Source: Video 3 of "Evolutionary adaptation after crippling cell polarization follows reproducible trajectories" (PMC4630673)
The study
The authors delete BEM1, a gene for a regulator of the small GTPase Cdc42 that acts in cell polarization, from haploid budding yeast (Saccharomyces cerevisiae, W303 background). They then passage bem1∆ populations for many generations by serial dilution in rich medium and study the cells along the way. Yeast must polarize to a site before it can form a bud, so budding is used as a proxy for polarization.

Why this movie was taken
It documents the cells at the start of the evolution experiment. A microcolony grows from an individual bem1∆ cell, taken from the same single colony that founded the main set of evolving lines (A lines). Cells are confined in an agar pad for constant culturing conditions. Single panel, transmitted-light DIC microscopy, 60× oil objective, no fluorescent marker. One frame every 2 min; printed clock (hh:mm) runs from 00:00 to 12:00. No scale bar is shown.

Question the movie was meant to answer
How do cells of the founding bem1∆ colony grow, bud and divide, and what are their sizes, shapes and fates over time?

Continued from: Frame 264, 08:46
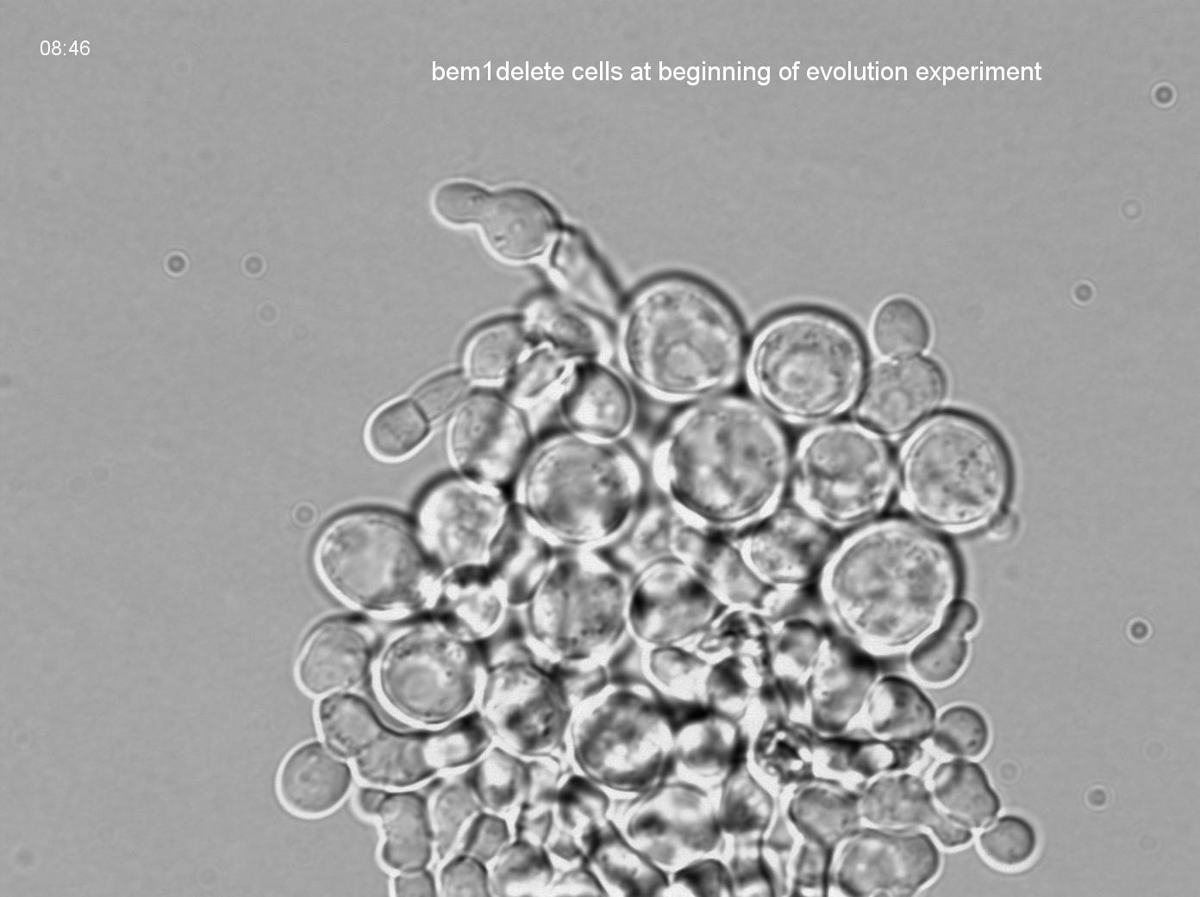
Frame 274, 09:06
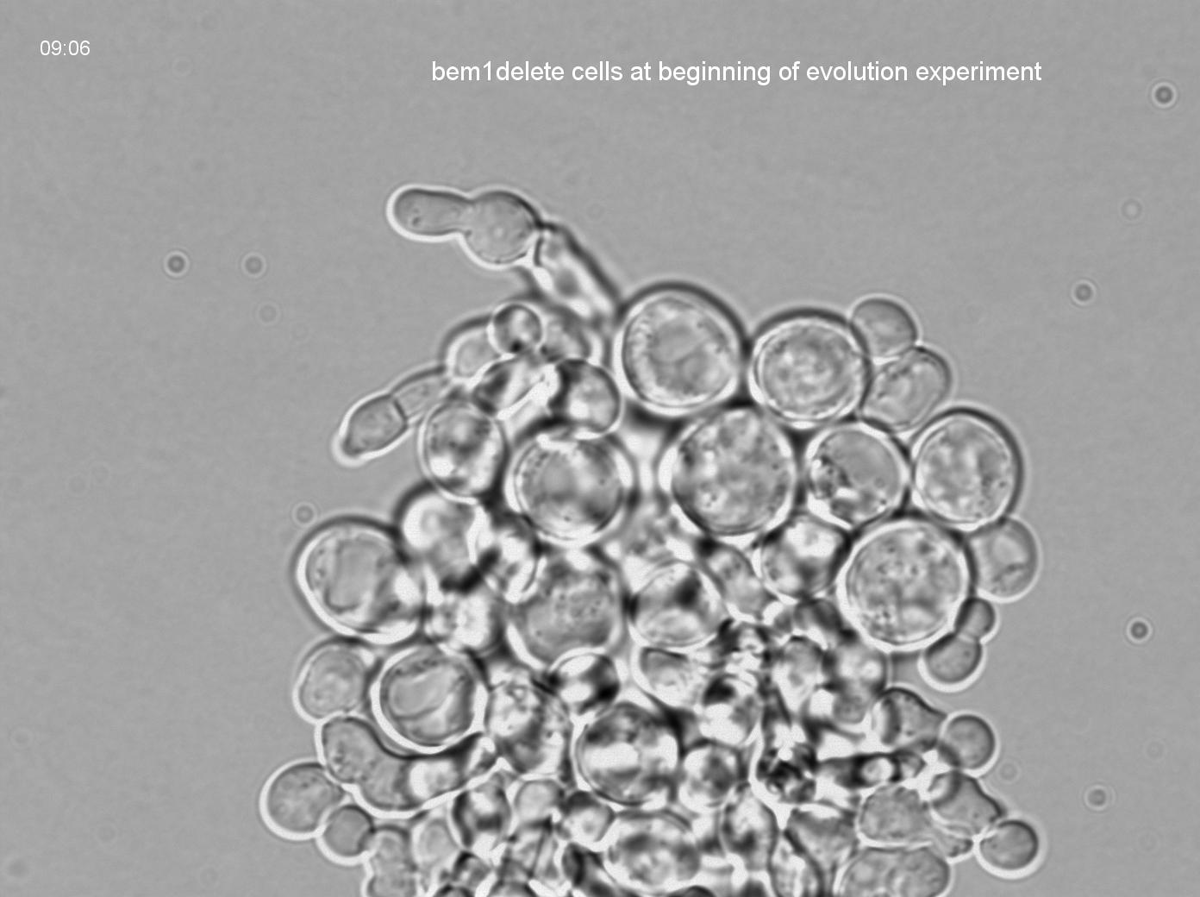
A delayed right-flank cell regains polarity and concentrates growth in one bud. A nub forms on the rim of the outermost round cell at about 08:44, touching no other cell at first, so this large cell is very probably its mother; only later does it press against the largest giant. It becomes a well-rounded body by 09:06 while its mother stays nearly the same width, so surface delivery has shifted to the bud. The expansion in 20 minutes suggests that a large mother can supply membrane and wall quickly once a site is set.

Other cells polarize too. The end cell of the chain that grew from the club's daughter is rounded at 08:46 but sharpens to a point by about 09:00, suggesting renewed growth at its free end. A small round body appears near the tube's base by 08:54 and enlarges steadily, as a bud would. The tube's terminal bud keeps lengthening, as expected of sustained tip growth. The giants barely widen, no new collapse is evident, and the second failed cell remains crumpled.

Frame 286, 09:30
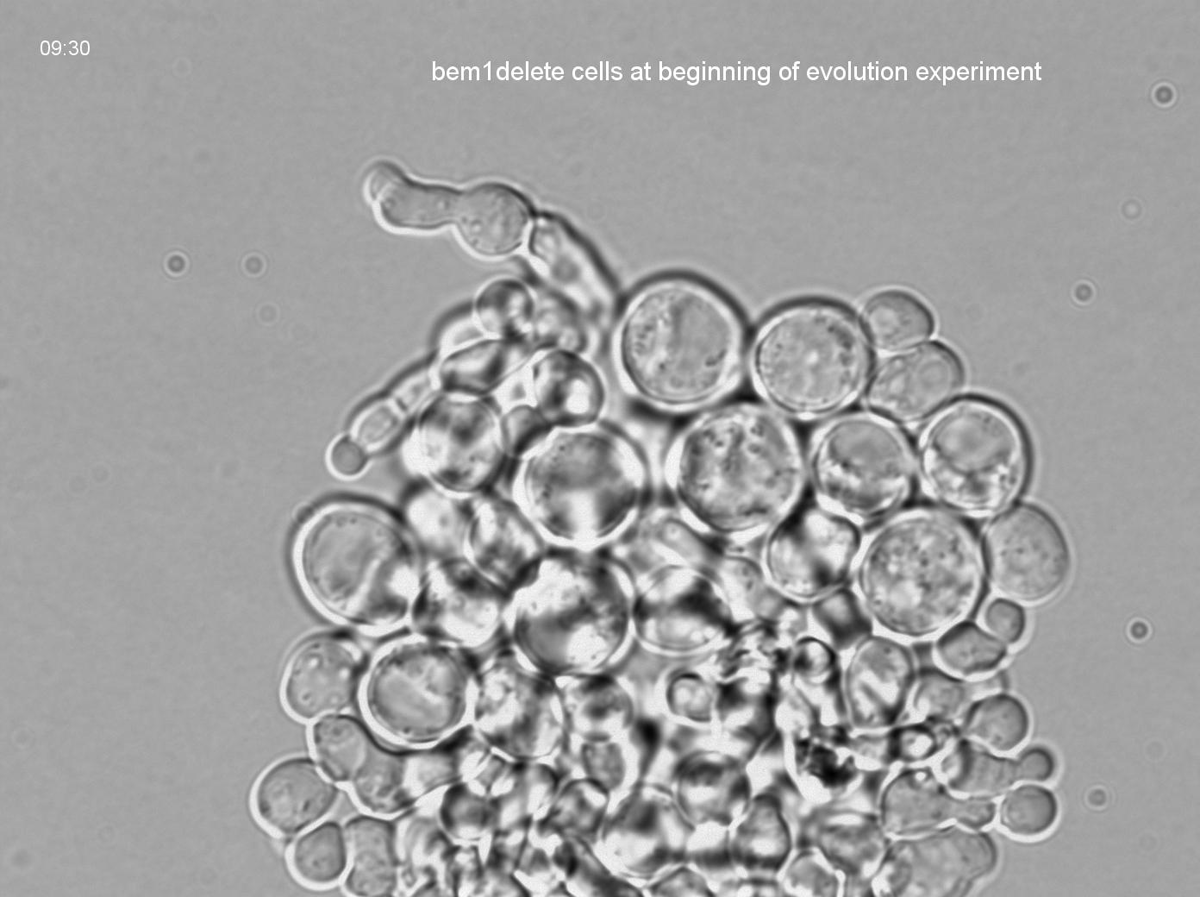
Two more cells in the colony interior fail, while cells at the margin keep polarizing. A large round cell near the second failed cell holds its full outline at 09:18 but is a small, angular body by 09:20, and its neighbours move into the space. The smaller, half-oval cell nearer the giants follows between 09:28 and 09:30, leaving a small round remnant. Losing that much volume within two minutes fits rupture and loss of turgor better than slow starvation, and again affects cells of different sizes. Misdirected wall synthesis probably leaves weak spots; crowding might add stress, but the giants stay intact.

At the colony edge, the pointed end cell of the chain from the club's daughter forms a distinct bud by 09:18, so its point marked a new bud site. The tube's elongated terminal bud gains a terminal knob by 09:26, either a new bud or a renewed burst of tip growth. A right-edge cell also buds by 09:22. The outermost right-flank cell's bud enlarges strongly while that cell barely widens, supporting redirected growth.

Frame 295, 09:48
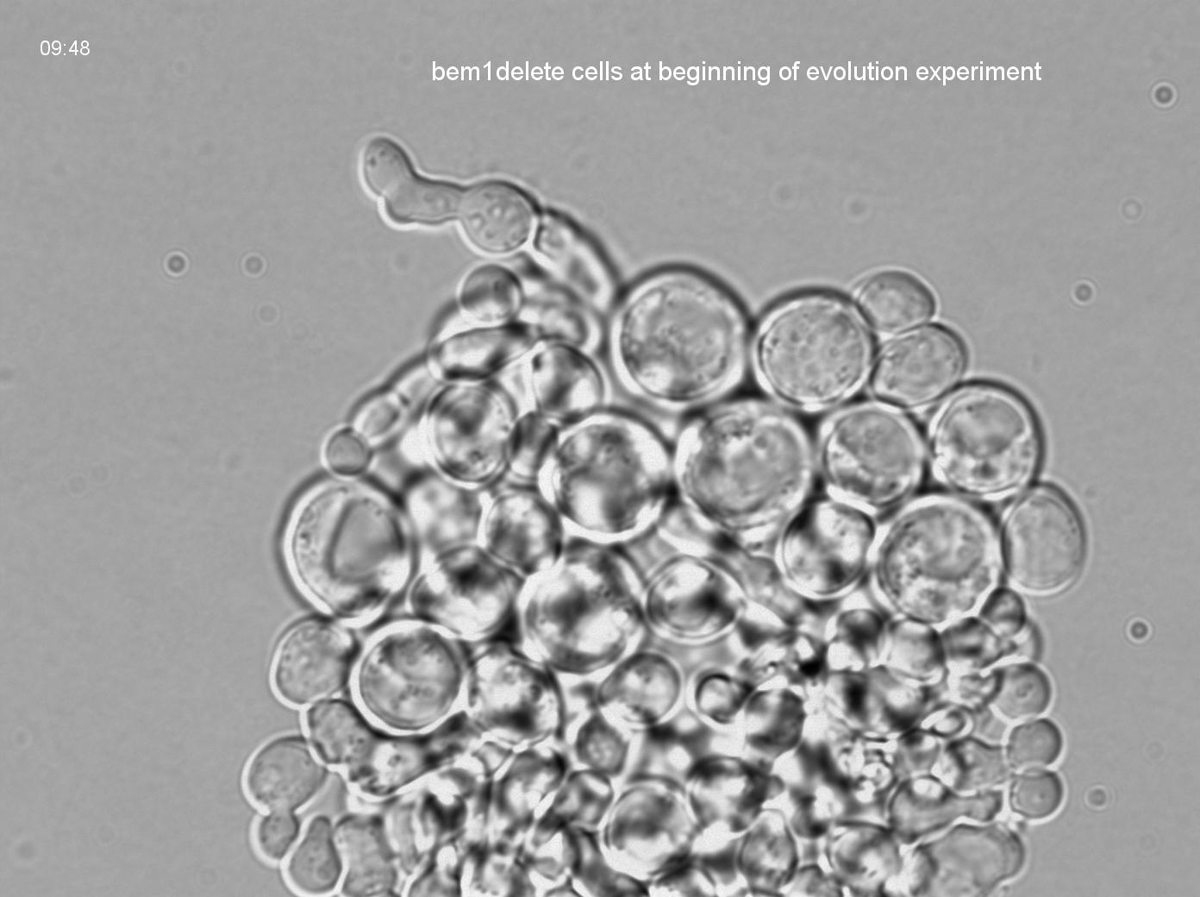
The end of the tube confirms a new polarity site. Its terminal knob widens steadily into an oval bud behind a clear neck by 09:48, while the elongated cell behind it hardly changes, so a new bud fits better than a renewed burst of tip growth. The outermost right-flank cell's probable bud also still enlarges, more slowly than before, and the giants widen little. Smooth compartments become clearer in the largest right-flank giant and the left-flank giant. These are probably vacuoles, whose enlargement or fusion may add to cell volume.

In the interior, the collapsed cells no longer fill their space. A small cell beneath the central giants shifts and fills out into an oval between 09:30 and 09:32, probably freed from compression. Between 09:42 and 09:44 the crumpled area abruptly rearranges, and an oval cell nearer the right margin loses its recognizable outline. That may be another rupture, but displacement or tilting out of focus is equally possible. The earlier failed cells show no recovery.

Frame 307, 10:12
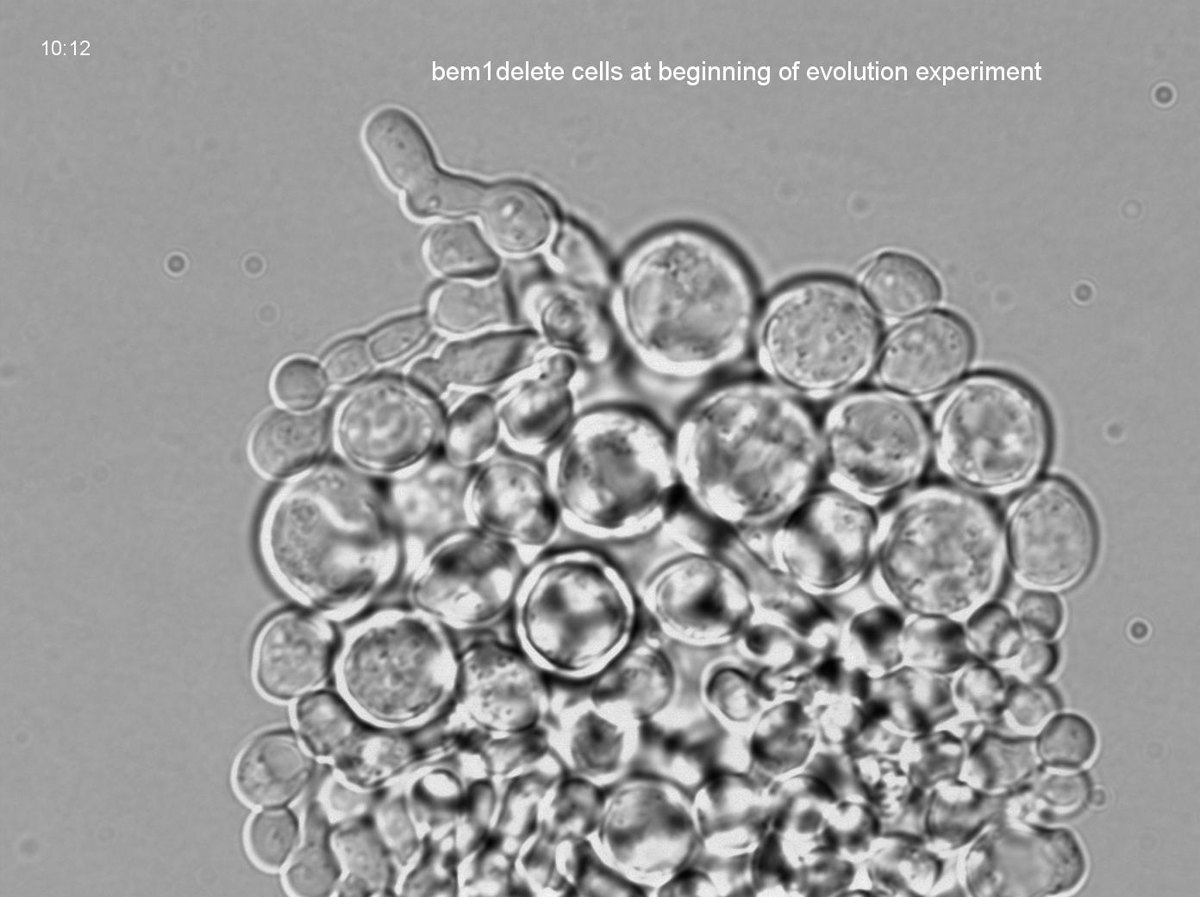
A central giant probably fails, and in the same step the crowded colony relaxes. At 10:10 the giant has a broad, soft outline; at 10:12 it is about a sixth narrower, with a sharp, thick-looking rim and smooth contents. A shift in focal plane could sharpen it, but the loss of width suggests water or membrane integrity was lost inside an intact wall. It does not crumple as the earlier failed cells did.

Between the same two frames the overlapping narrow cells at the upper left margin abruptly spread outward, and a round cell from behind them moves to the edge with another body beside it. The spread-out chain of short cells must largely have been made earlier, because several bodies appear together, too fast for budding. Stacking had therefore hidden some polarization. Growth pressure is probably released as cells slip into one layer; the giant's volume loss may have triggered the slip, or the slip may have stressed the giant.

The tube's oval end bud steadily lengthens into a rod while its mother barely changes, consistent with sustained tip growth. The left-flank giant widens with no clear new bud, and its large, probably vacuolar, compartment changes shape.

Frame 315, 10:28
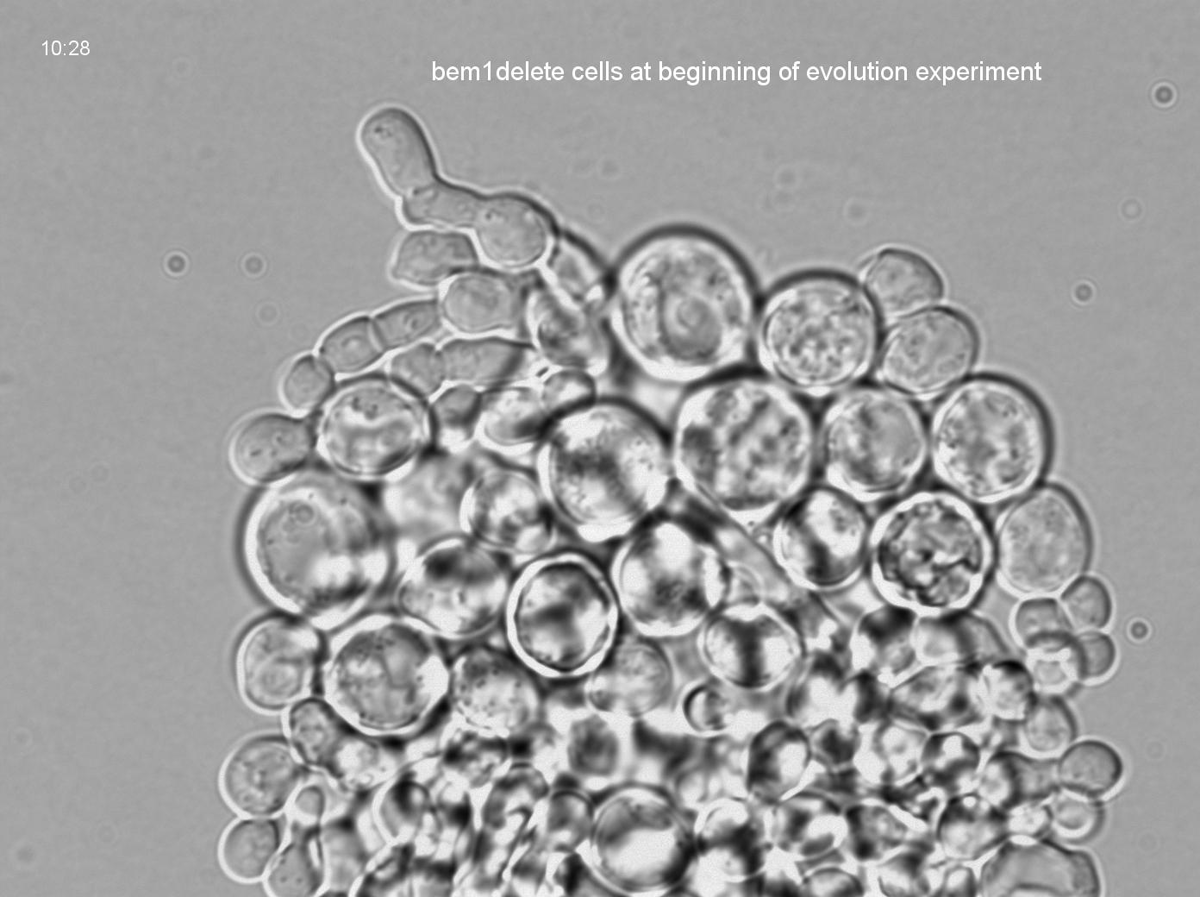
A right-flank giant, the one beside the large oval bud of the outermost cell, probably fails. Its interior is finely granular at 10:18 but broken into dark, irregular clumps at 10:20, while its outline shrinks slightly and gains a sharp, thick-looking rim; the clumps then hold the same arrangement. This fits cytoplasmic collapse inside a largely intact wall, perhaps after membrane leakage, but vacuole fragmentation under stress is possible without a viability marker. The central giant that shrank at 10:12 keeps its thick-looking rim and does not regain size, supporting a lasting loss of water or membrane integrity.

Stacked cells keep slipping into one layer. Between 10:16 and 10:18 a large round cell moves abruptly into the gap below the central giants, displacing the smaller oval cell there; it is far too large to have grown that fast. Small cells at the right margin shift outward at about the same time, as expected when growth pressure is released. The right-flank giant fails directly after this shift, so mechanical stress may have contributed. The tube's rod-shaped end bud barely lengthens.

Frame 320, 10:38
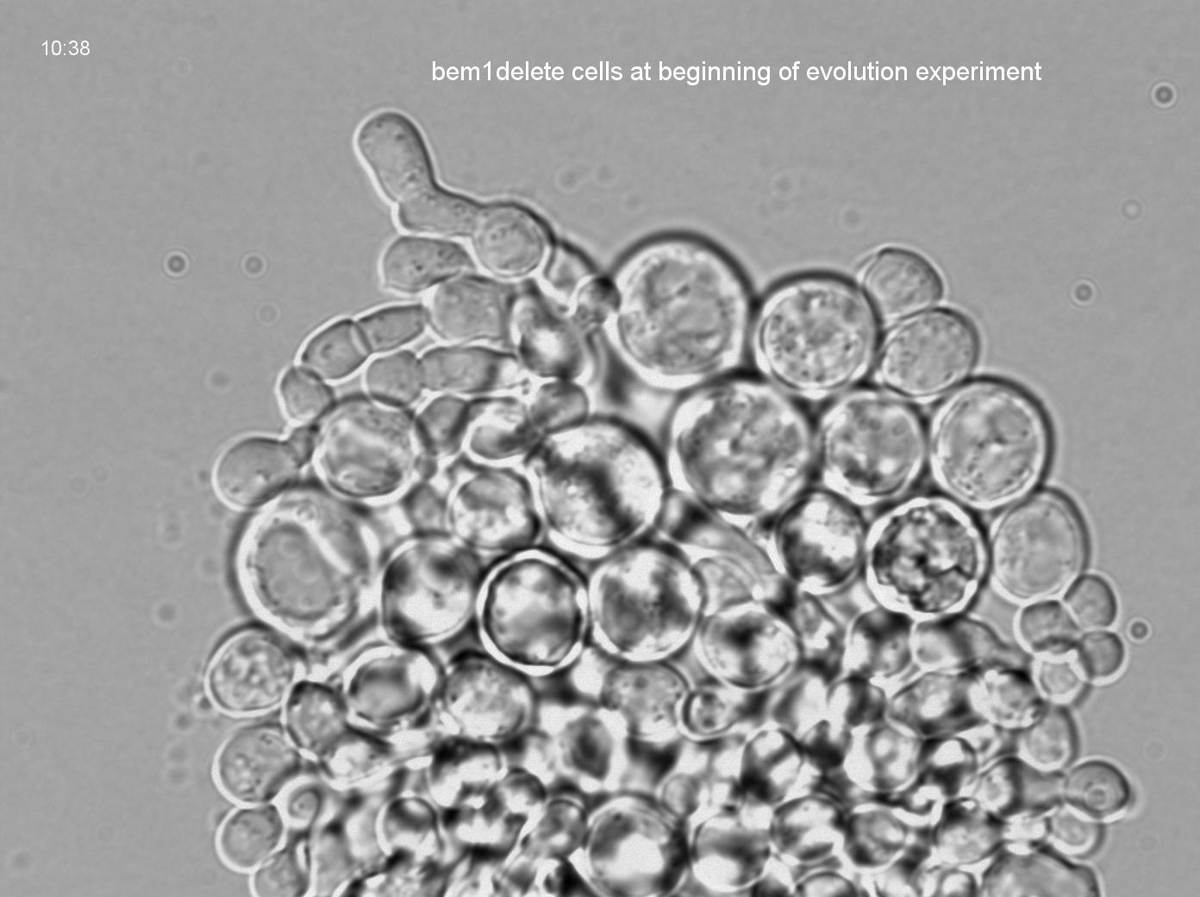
Another cell probably bursts, this time near the left margin. The large round cell just inside the left flank, below the left-flank giant, keeps its full width through 10:32. By 10:34 it is about a quarter narrower and its rim is thick and bright. In the same step, many fine specks appear in the medium beside the colony and remain there to 10:38. Sudden volume loss together with expelled material points to wall rupture, with turgor driving cytoplasm out, although the specks cannot be traced to one cell. The wall probably recoils as turgor is lost.

Neighbours then shift: the central giants and the oval cell beside them move toward the ruptured cell, and the oval cell rounds up, as expected when crowding pressure falls.

The right-flank giant with clumped contents stays clumped, making death likelier than transient vacuole fragmentation. The shrunken central giant keeps its thick rim without regaining size. The tube's rod-shaped end bud still barely lengthens, so its tip growth has probably ended or paused.

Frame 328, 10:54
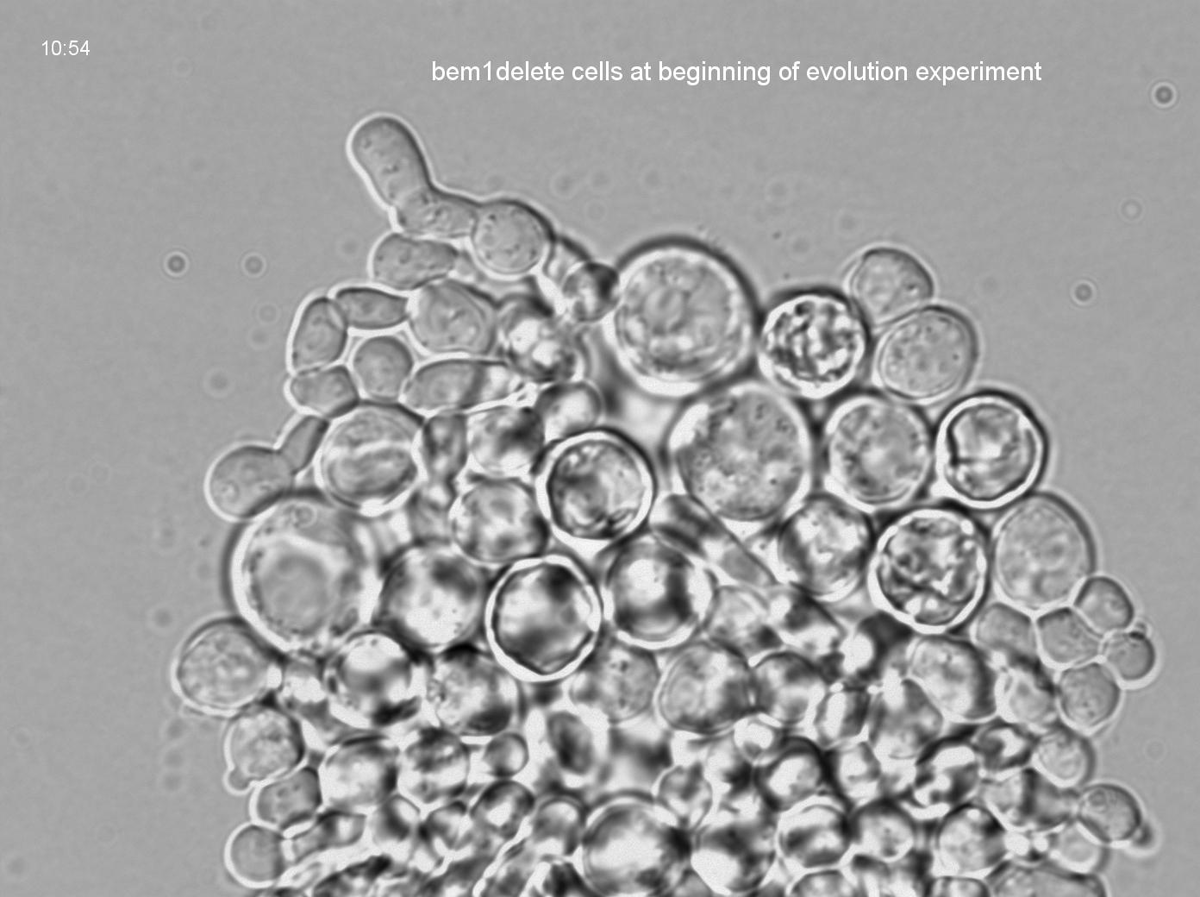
Failure is spreading among the enlarged cells: three more abruptly lose volume within about 14 minutes. The upper central giant loses about a fifth of its width between 10:38 and 10:40, gaining a sharp, thick-looking rim. A round cell at the upper edge coarsens inside by 10:44, then shrinks around clumped contents by 10:46. The outermost right-flank cell is full at 10:50 but about a tenth narrower at 10:52. Its bud stays full, so a septum had probably already separated the two. These walls contract without crumpling, suggesting membrane leakage and lost turgor, possibly after small wall breaches. The two largest giants at the upper edge stay full, so size alone does not set the time of failure.

The left-margin cell that shrank at 10:34 becomes rounder and its rim looks thinner, perhaps as it shifts in focus, but it does not regain its former width, so rupture remains the better reading. Small living cells at both margins spread outward, and those at the upper left reorient; one lower-left cell gains a nub, possibly a bud.

